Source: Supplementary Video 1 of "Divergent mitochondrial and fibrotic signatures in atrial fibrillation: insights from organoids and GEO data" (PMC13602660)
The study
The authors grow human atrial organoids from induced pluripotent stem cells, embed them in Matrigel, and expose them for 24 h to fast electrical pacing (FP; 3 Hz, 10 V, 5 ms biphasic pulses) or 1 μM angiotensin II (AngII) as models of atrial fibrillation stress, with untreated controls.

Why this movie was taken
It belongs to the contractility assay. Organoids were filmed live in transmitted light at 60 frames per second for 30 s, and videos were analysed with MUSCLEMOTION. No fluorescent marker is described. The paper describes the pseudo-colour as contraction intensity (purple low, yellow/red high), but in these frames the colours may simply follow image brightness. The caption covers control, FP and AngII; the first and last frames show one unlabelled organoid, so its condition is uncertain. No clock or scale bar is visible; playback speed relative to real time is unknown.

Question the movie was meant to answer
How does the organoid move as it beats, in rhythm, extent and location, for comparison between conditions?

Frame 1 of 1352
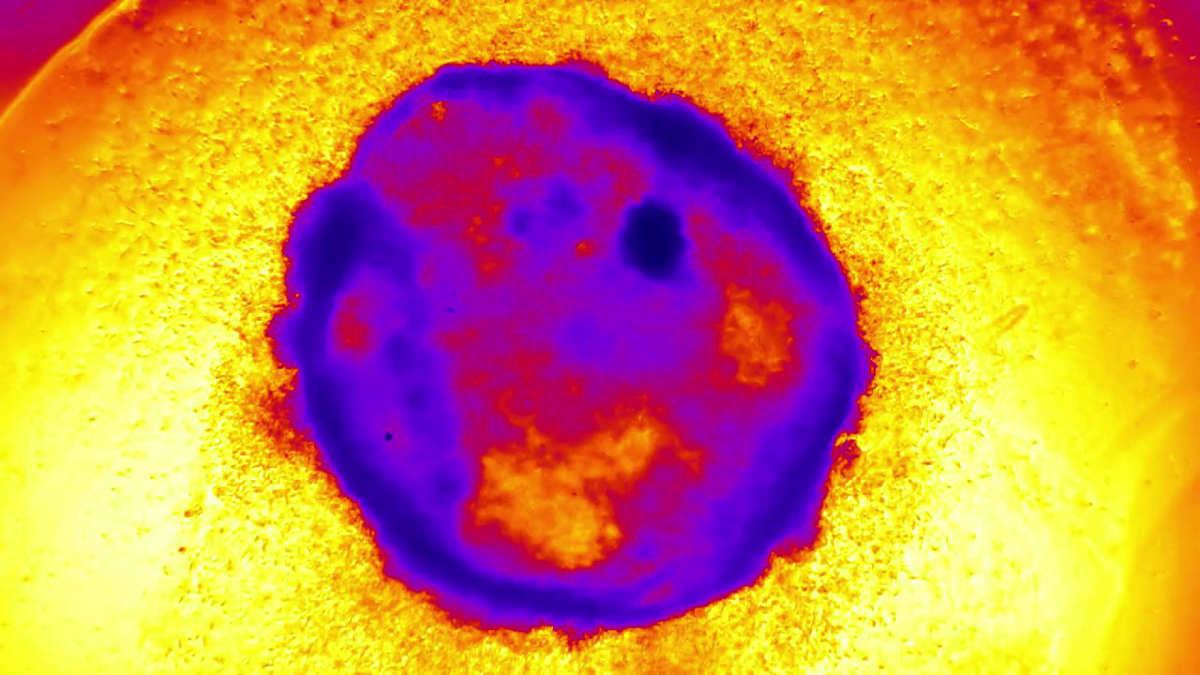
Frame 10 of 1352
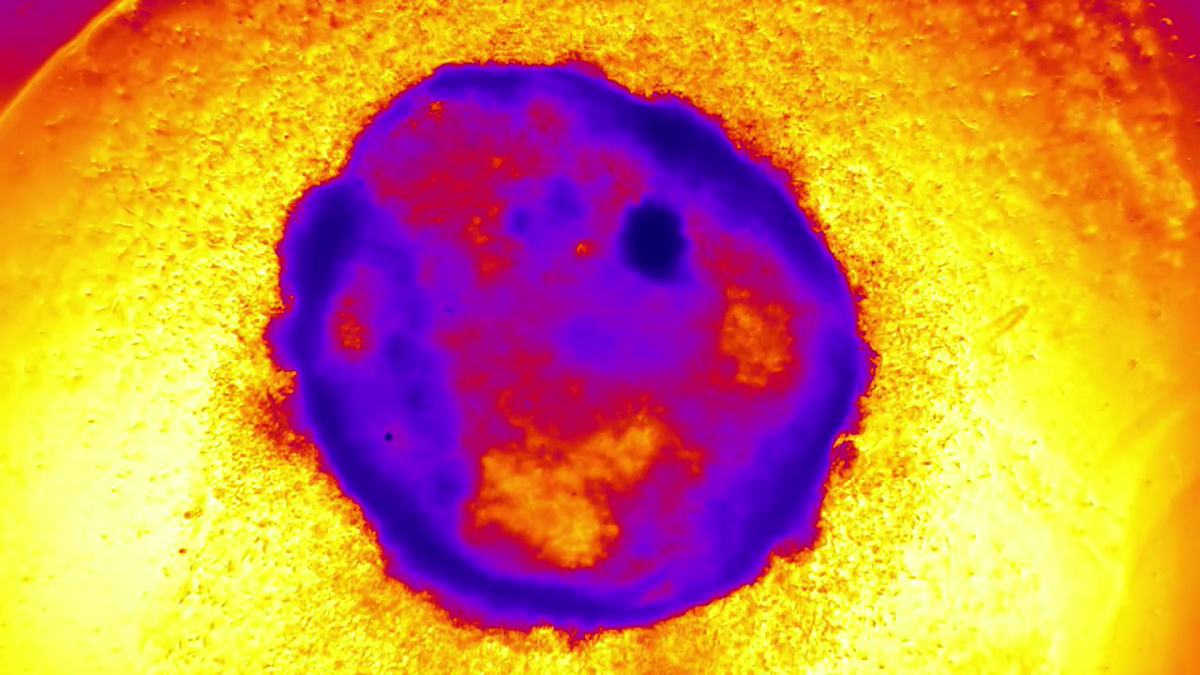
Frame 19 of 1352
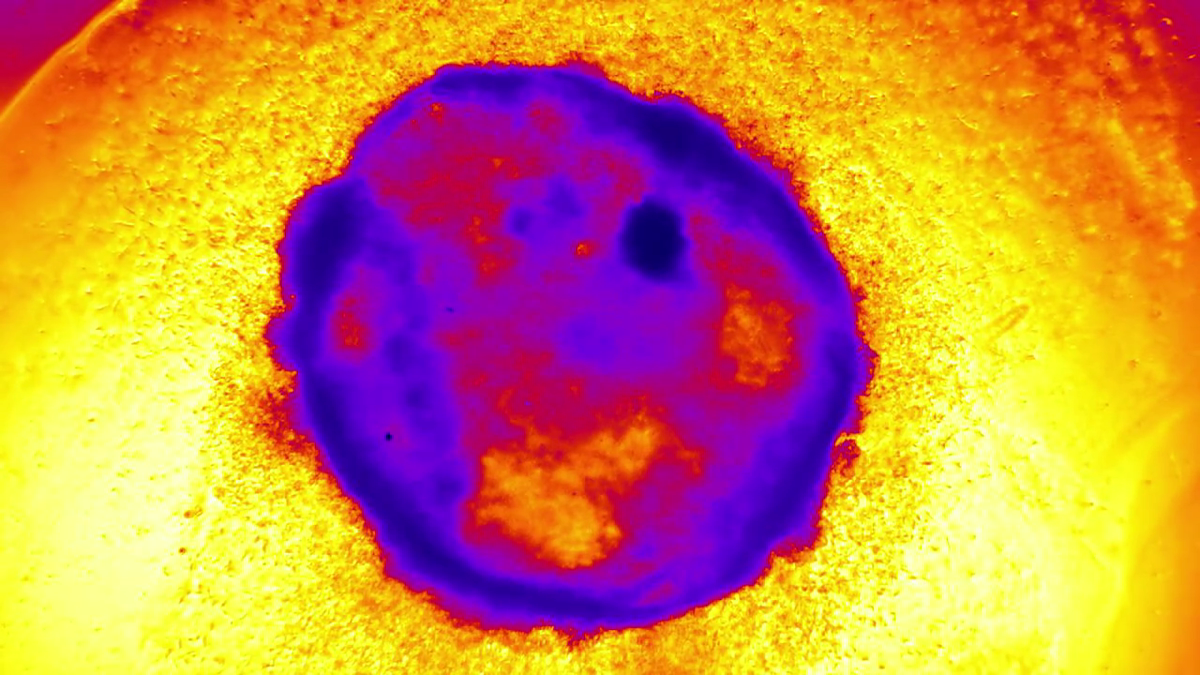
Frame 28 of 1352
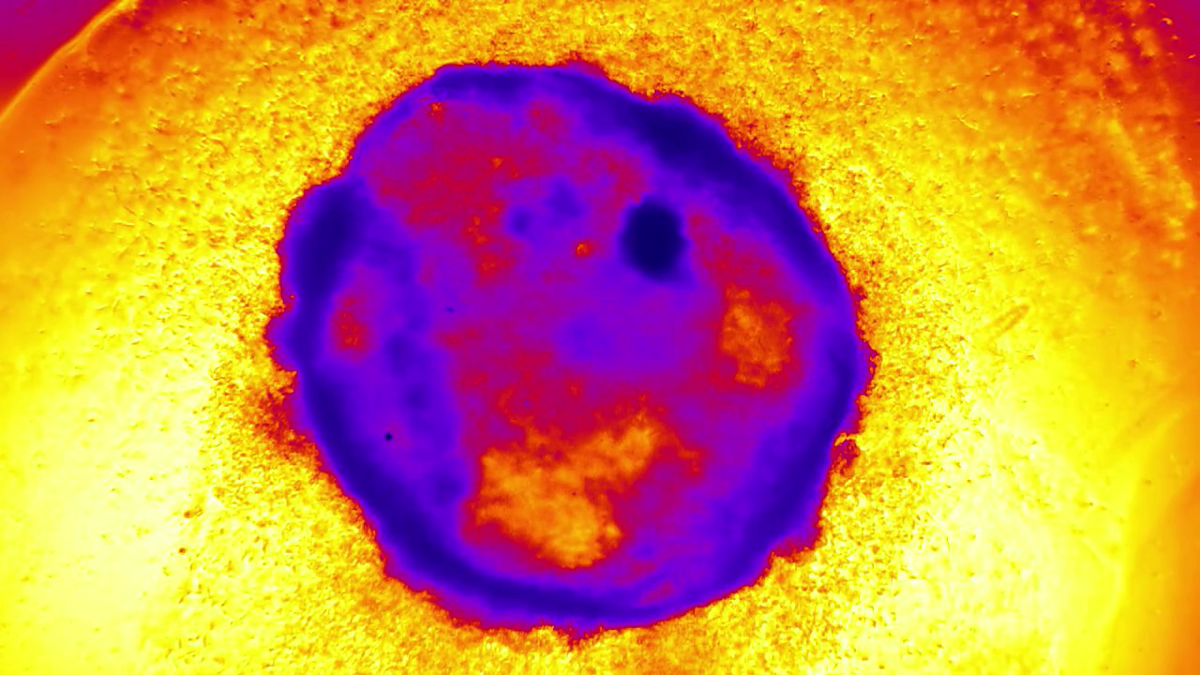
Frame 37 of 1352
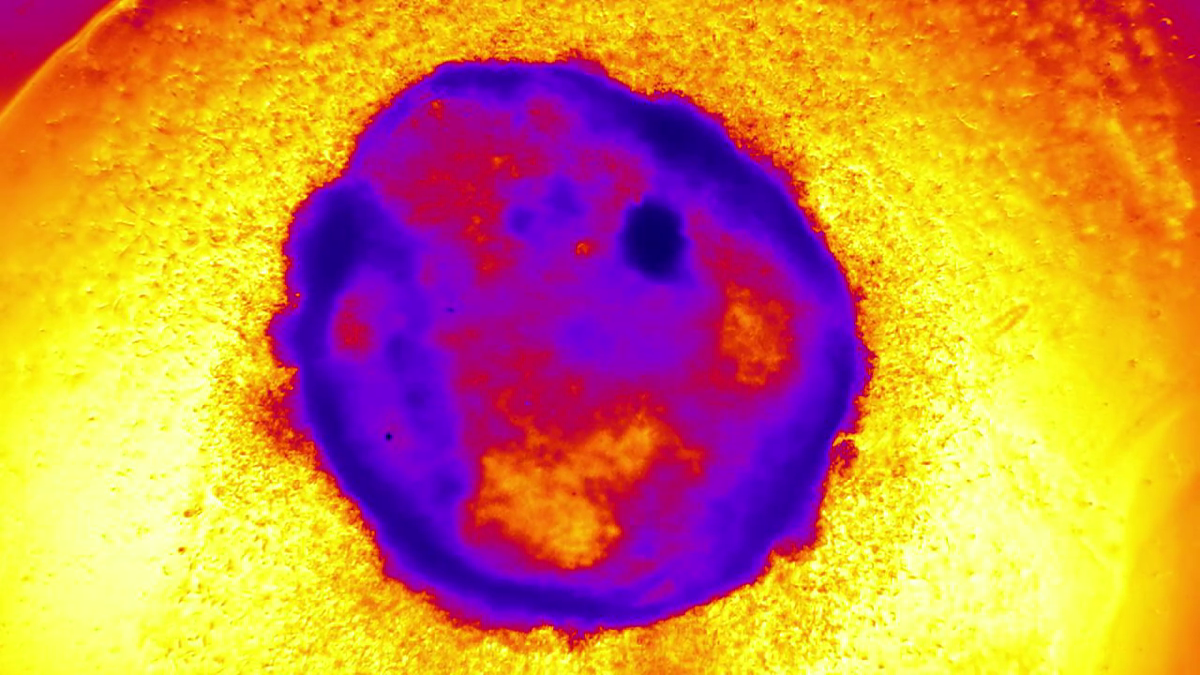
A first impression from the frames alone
Several muscle groups in one organoid each keep their own stable rate, and none captures another. Seen: from the peak times in the notes, the upper-left wall repeats about every 35 frames, the lower-right wall about 24, the wall beside the opaque spot 26-27, the opposite wall 36 and the top tissue 42-43, and the firing order changes through the movie. Known: well-coupled heart muscle is normally entrained by its fastest pacemaker. Inference: the faster groups fail to drive the slower ones for the whole film, so excitation probably does not cross between groups, while each group still relaxes fully. This looks like block between stable automatic foci, and not re-entry or chaotic fibrillation, which would be a different kind of fibrillation model.

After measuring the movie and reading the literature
One heart organoid beats to several separate clocks
In one lab-grown human atrial organoid, five patches of muscle each kept a steady beat of their own, at least four of them drifting past one another throughout the film, while another patch mostly moved with every second beat of its neighbour.

What the film cannot settle comes first: it records motion, not voltage or calcium, so electrical block is untested; the organoid is unlabelled, and it is one organoid.

Well-joined heart muscle follows its fastest pacemaker. Here it does not. A dominant-period map, the check the first reader asked for, shows compact areas with different rates: upper-left wall 35.0 frames, right wall about 35.8, upper-right 26.5, lower-right 24.2, top tissue 42.3. All five are steady, with beat-to-beat variation of 2-4%, partly from three-frame sampling. Four of them (upper-left, upper-right, lower-right, top) are unlocked in six of six pairs, slipping 4.6 to 23 cycles with no simple ratio index above 0.15. They are not echoes or harmonics of the upper-left stroke, although that stroke does move the surrounding gel.

Some measurements go against full independence. The right wall slips only one cycle against the upper-left wall, and against its lower-right neighbour it has a 3:2 index of 0.57 that I did not test against surrogates. On the left, the wall is irregular, about every 20 frames, and the tissue inside it about every 36. Of the inner beats, 95% coincide with a wall beat, against at most 68% in 1000 shuffled controls; 27 of 36 inner intervals hold two wall beats and nine hold one. That looks like partial transmission, but its direction is below the sampling limit. A patch near 39 frames depends on its neighbour's phase, which mixed motion explains equally well. A 29.9-frame rhythm is probably video compression. So 'none captures another' is too strong.

The best reading is several automatic foci, isolated or nearly so, with leaky borders. One wave or one circuit cannot give these rates; a small circuit in each patch could. The cause is open. MOESM1, perhaps the control by file order, holds two rates (43.5 and 47.6 frames), and MOESM3 none that is stable. The many-clock pattern itself repeats in neither. Treatment began after 15 days of differentiation, and organoids were pooled and re-embedded, so young tissue or fused aggregates are alternatives.

The paper calls treated motion fragmented or irregular; the text and caption read report no regional rates. Figure images were not available to open. Unsynchronised centres with distinct, changing frequencies are known in early flat iPSC-heart cultures (PMC5583397). What remains new is steady rates in one 3D atrial organoid plus a mostly 2:1 pair: a new case of a known kind. A whole-organoid trace would sum these clocks and might be misread as weak, irregular contraction (inference).

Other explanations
1. Harmonics or passive echoes of one beat (about 3% for UL, UR, LR, TOP). Against: unlinked fundamentals with their own second harmonics, local maps, 4.6-23 cycles of slip. For: gel around UL moves passively at 35.
2. Codec, splice or frame-rate artefact (about 2%). Against: no duplicate kept frames, periods confined to tissue. For: the 29.9 component.
3. Several organoids or aggregates fused or pressed together (about 10%). For: droplets pooled and re-embedded. Against: one continuous outline; one organoid per droplet before pooling. Would still be separate foci.
4. Re-entry: one circuit about 3%; a small circuit per patch about 7%. Against one circuit: CV 0.02-0.04 with different means.
5. Weakly coupled oscillators with partial pulling, not full isolation. For: R/LR 3:2 index 0.57, the 2:1 pair, the 39-frame patch. Against: six clean pairs. It can hold for some borders alongside the main reading.
6. Residual 3 Hz pacing (about 1%). Against: no shared rate.

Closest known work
Nearest: PMC5583397 (opened in passages). In 2D hiPSC-cardiomyocyte cultures, early beating centres in one field are not synchronised and 'beat at distinct frequencies which also frequently change in time', then synchronise within days. Same: several unlinked rates seen by label-free video. Left as new: one 3D atrial organoid, rates steady for the film, and a mostly 2:1 neighbour pair.
PMC8886216 (opened): monolayer video finds sub-regions that beat apart from the global signal and synchrony that varies. Differs: 2D, few regions.
PMC4452796 (opened): rat monolayers with localised ectopic origins and re-entry. Differs: 2D, propagating waves.
PMC13002374 (opened): GJA5 plus ATP1A1 knock-down in hiPSC-atrial tissue gives irregular beats and slow conduction. Differs: no separate steady foci in passages read.
PMC11838751 (opened): propagating activation mapped over a cardiac organoid, the coupled case.
PMC517946 (listed, not opened): isolated cardiac cells beat independently until connected.

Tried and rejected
- First ICA run returned no output; the faster rerun worked. Several components mixed sources, so small ROIs were used for timing.
- 29.9-frame 'sixth clock' rejected as a likely keyframe.
- 19.25, 37.8 and 38.9 as stable clocks rejected: CV 0.11-0.18.
- Phase modulation of the 39-frame patch survives regression of its neighbour's trace (R2 0.51), but readout shift fits as well; not claimed.
- A clean refractory threshold for the 2:1 pair: not found. At gaps of about 18-24 frames most wall beats are blocked but five conduct; at 31 or more all listed conduct. No Wenckebach claim.
- Full independence of all five clocks: not claimed, because of R/LR and UL/R.
- MOESM1 periods 51.4, 70.4, 35.4 and all MOESM3 candidates rejected (CV 0.22-0.53).

